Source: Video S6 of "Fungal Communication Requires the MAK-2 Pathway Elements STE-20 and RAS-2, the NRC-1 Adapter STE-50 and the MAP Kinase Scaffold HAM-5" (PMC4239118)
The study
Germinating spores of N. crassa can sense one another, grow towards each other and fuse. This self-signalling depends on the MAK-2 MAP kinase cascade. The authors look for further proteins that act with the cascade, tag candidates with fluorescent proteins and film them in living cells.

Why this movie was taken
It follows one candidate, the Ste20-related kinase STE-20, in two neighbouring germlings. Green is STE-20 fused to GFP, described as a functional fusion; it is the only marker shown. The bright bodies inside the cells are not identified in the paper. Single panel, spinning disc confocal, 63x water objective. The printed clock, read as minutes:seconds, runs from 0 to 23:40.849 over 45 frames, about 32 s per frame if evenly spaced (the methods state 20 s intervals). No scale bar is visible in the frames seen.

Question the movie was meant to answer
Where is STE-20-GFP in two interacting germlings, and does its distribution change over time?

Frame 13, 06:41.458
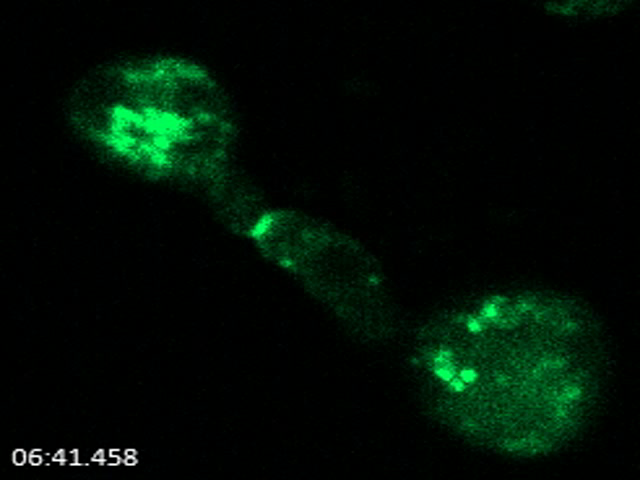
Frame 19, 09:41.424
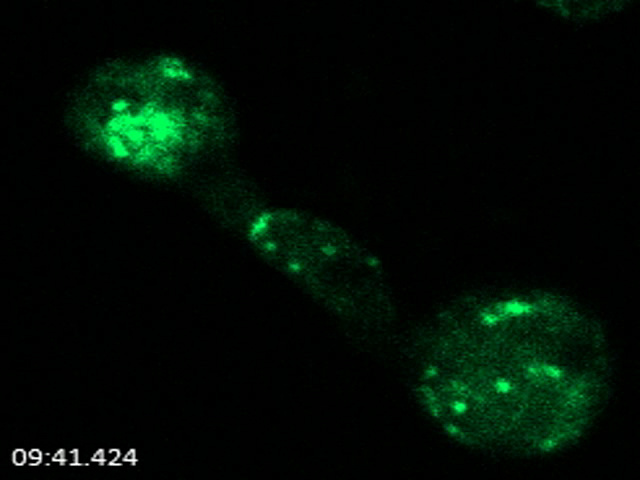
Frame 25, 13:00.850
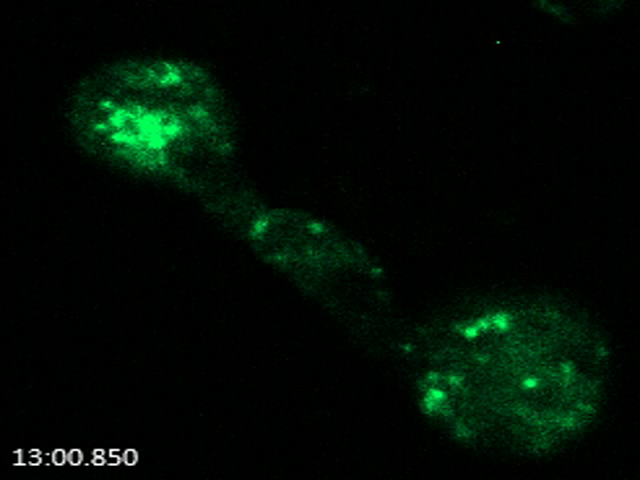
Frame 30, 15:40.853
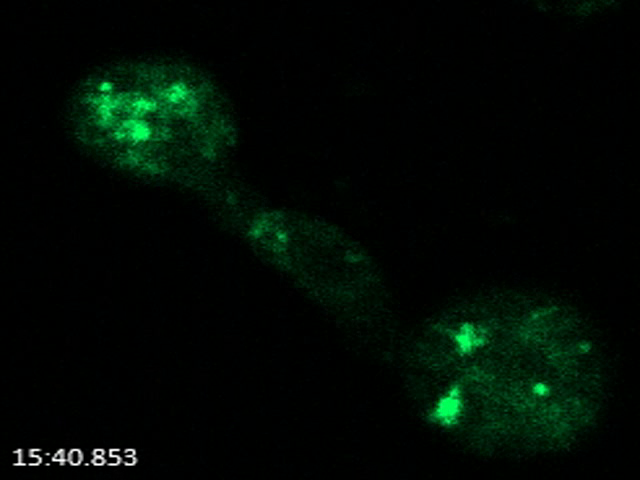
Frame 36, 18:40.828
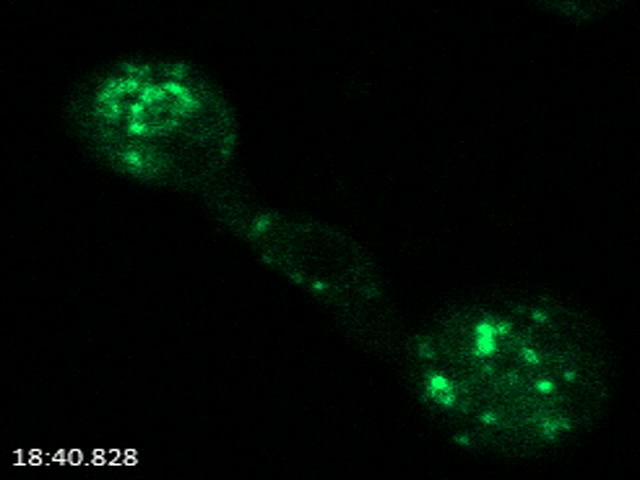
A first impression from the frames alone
Dips at the settled contact may recur every three to four minutes. Frames: the bar is weak at about 08:00-08:40, 11:20-12:00, 16:02 and 20:01, with recoveries between; a smaller dip near 14:40 spoils a clean rhythm. The notes saw no clear period, but the main dips lie roughly three to four minutes apart, close to the cited duration of a MAK-2 turn. Inference: the cascade might keep pulsing at the contact after tip-to-tip alternation ends. Uneven sampling, focus and few cycles make this weak.

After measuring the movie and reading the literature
Contact-site kinase flickers, but without a detectable rhythm
In the one filmed pair of fungal germlings, the kinase STE-20 builds up where the cells touch and then flickers irregularly; the dips seen by eye do not add up to a demonstrable three-to-four-minute rhythm.

What could not be tested comes first. Only one STE-20 contact was filmed, in one plane, without membrane marker or MAK-2 channel. The cause of any flicker is therefore open, and my negative applies to this pair alone.

When two Neurospora germlings touch, the signalling kinase STE-20 gathers in a bright bar at the contact. The first reader saw the bar fade and recover every three to four minutes and asked whether the MAK-2 cascade keeps pulsing there.

The fading is real in the pixels. With all clocks read and drift corrected, the bar dips at 8:42, 12:01, 14:41, 16:03 and 20:01. Cytoplasm is about three times steadier and both halves of the bar dip together (r = 0.63). But the 12:01 dip lies on the trend, and 14:41 cannot be dismissed: detected spacings are 239, 160, 82 and 239 s. Relative to cytoplasm, the bar falls from 9.3 to 3.0 and returns to 8.0 at the end, so bleaching makes part of the apparent decline.

No rhythm is demonstrated in this 1 of 1 contact. Six of six bar/tube periodograms give p of 0.30 or higher. The test finds the HAM-5 tip oscillation in Video S2 at about 295 s (p 0.012-0.020), and would find 20% STE-20 pulses about nine times in ten, but often miss 10-15%. Two results cut the other way: the STE-50 approach, another expected positive, passed only the shuffle null; and a dip-spacing test shaped after the data was passed at two of three thresholds, with 4-5% in shuffles. Hence I leave 0.07 for the pulses.

The flicker's source is inferred. RAS-2 at its contact flickers too, 1.3-1.6 times less than STE-20, in only 17 unsaturated frames. STE-20 tips without a partner also vary in Video S8, which is too short to test the period.

In Video S3, MAK-2 and HAM-5 dip strongly together once at one contact, with nominal 400-420 s modulation and under two cycles. In print, EOP-1 'continued to oscillate at the contact point' (PMC13075794), while HAM-5 'remained there' until cytoplasm mixed (PMC4238974). So continued pulsing after touch is already a reported kind of event, for another protein. The source paper calls STE-20 stable at tips and plots no contact trace (Figure 5 and Figure S5).

Verdict: real irregular dips; the proposed period and its link to the cascade are unsupported. Several STE-20/MAK-2 pairs with z-stacks and a membrane reference would decide.

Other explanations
1. Three-to-four-minute STE-20 pulses driven by the MAK-2 cascade, about 0.07. For: eye-picked dips 8:42, 12:01, 16:03, 20:01 (199, 242, 239 s); dip-chain test 4-5% at two thresholds. Against: needs omission of 14:41; that test fails at the third threshold; 6 of 6 bar/tube periodograms not significant. Link to MAK-2 untested.
2. Weak slower coupling to the cascade (6-10 min), about 0.06. For: MAK-2 and HAM-5 dip together at 1 of 1 contact in S3; HAM-5 at the S2 contact also shows slow modulation (450-595 s, p(shuffle) 0.002 or less, p(correlated noise) 0.08-0.26). Against: no such peak in S6; injected 0.20 modulation at 400 s found in 81-91%, but at 585 s only 57-83%, so the slow end is poorly tested.
3. Focus as the full cause of the flicker, about 0.3 (a form of the committed reading, not exclusive). For: RAS-2 flickers too. Against: no correlation with outline area, sharpness or cell bodies; these are poor gauges of a thin interface.
4. Bleaching, drift, saturation, display scaling as cause of the dips: rejected. Cytoplasm falls smoothly, following the bar gives the same null, saturated bar pixels at most 18% (frame 13). Bleaching does explain part of the slow decline.
5. Alias of 20/40 s sampling: no support, r = -0.09 with interval.

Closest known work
Nearest, opened (passages): PMC13075794 (2026). GFP-EOP-1 'continued to oscillate at the contact point' after physical contact, cycling at about 8 min before contact. Same: oscillation persisting at a contact. Differs: EOP-1/SO module, another protein and a slower cycle. What is left as new here: nothing established; only the unproved idea that STE-20 does the same.
PMC4238974 (opened, passages): HAM-5/MAK-2 cycle about every 8 min (4 min per tip); HAM-5 at the contact 'remained there until the cytoplasm of the two germlings mixed'. No STE-20 imaging in passages read.
PMC4239118 (source, opened): STE-20 stable at tips and at the contact.
PMC3210136 (opened, passages): CDC-42/RAC/CDC-24 in germlings; no contact rhythm in passages read.
PMC10522335 and PMC3521734: seen only as search results.

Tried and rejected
Fixed mask, following mask, ratio and raw, detrend 1-3, two start frames: same null. Even-spaced clock replaced by the read clock. My first draft said the bar rose sixfold and declined about fourfold; the fixed mask misses the tips before contact and bleaching was not divided out. Following mask: about threefold raw rise; ratio 9.3 to 3.0 and back to 8.0.
Results that do not fit cleanly: RAS-2 frames 23-55 give 285 s with p(shuffle) 0.042 and 0.064, p(correlated noise) 0.08-0.12, but most of these frames are clipped, so it is neither a clean null nor a signal. RAS-2 is an imperfect reference: its bar itself rises and falls, and only 17 unsaturated frames were usable. STE-50 contact frames 37-62: p(shuffle) 0.052-0.196, best 335-415 s; frames 34-36 lose whole-cell brightness and were excluded. STE-50 approach gives 295-305 s against shuffles (0.008-0.034) but not correlated noise (0.17-0.38): 1 of 2 expected positive controls passed the stricter null. S3 peaks (400-420 s, p(correlated noise) 0.022-0.028) assume even frame spacing, clip at maxima and span under two cycles. S8 is too short and its apex detection unverified.

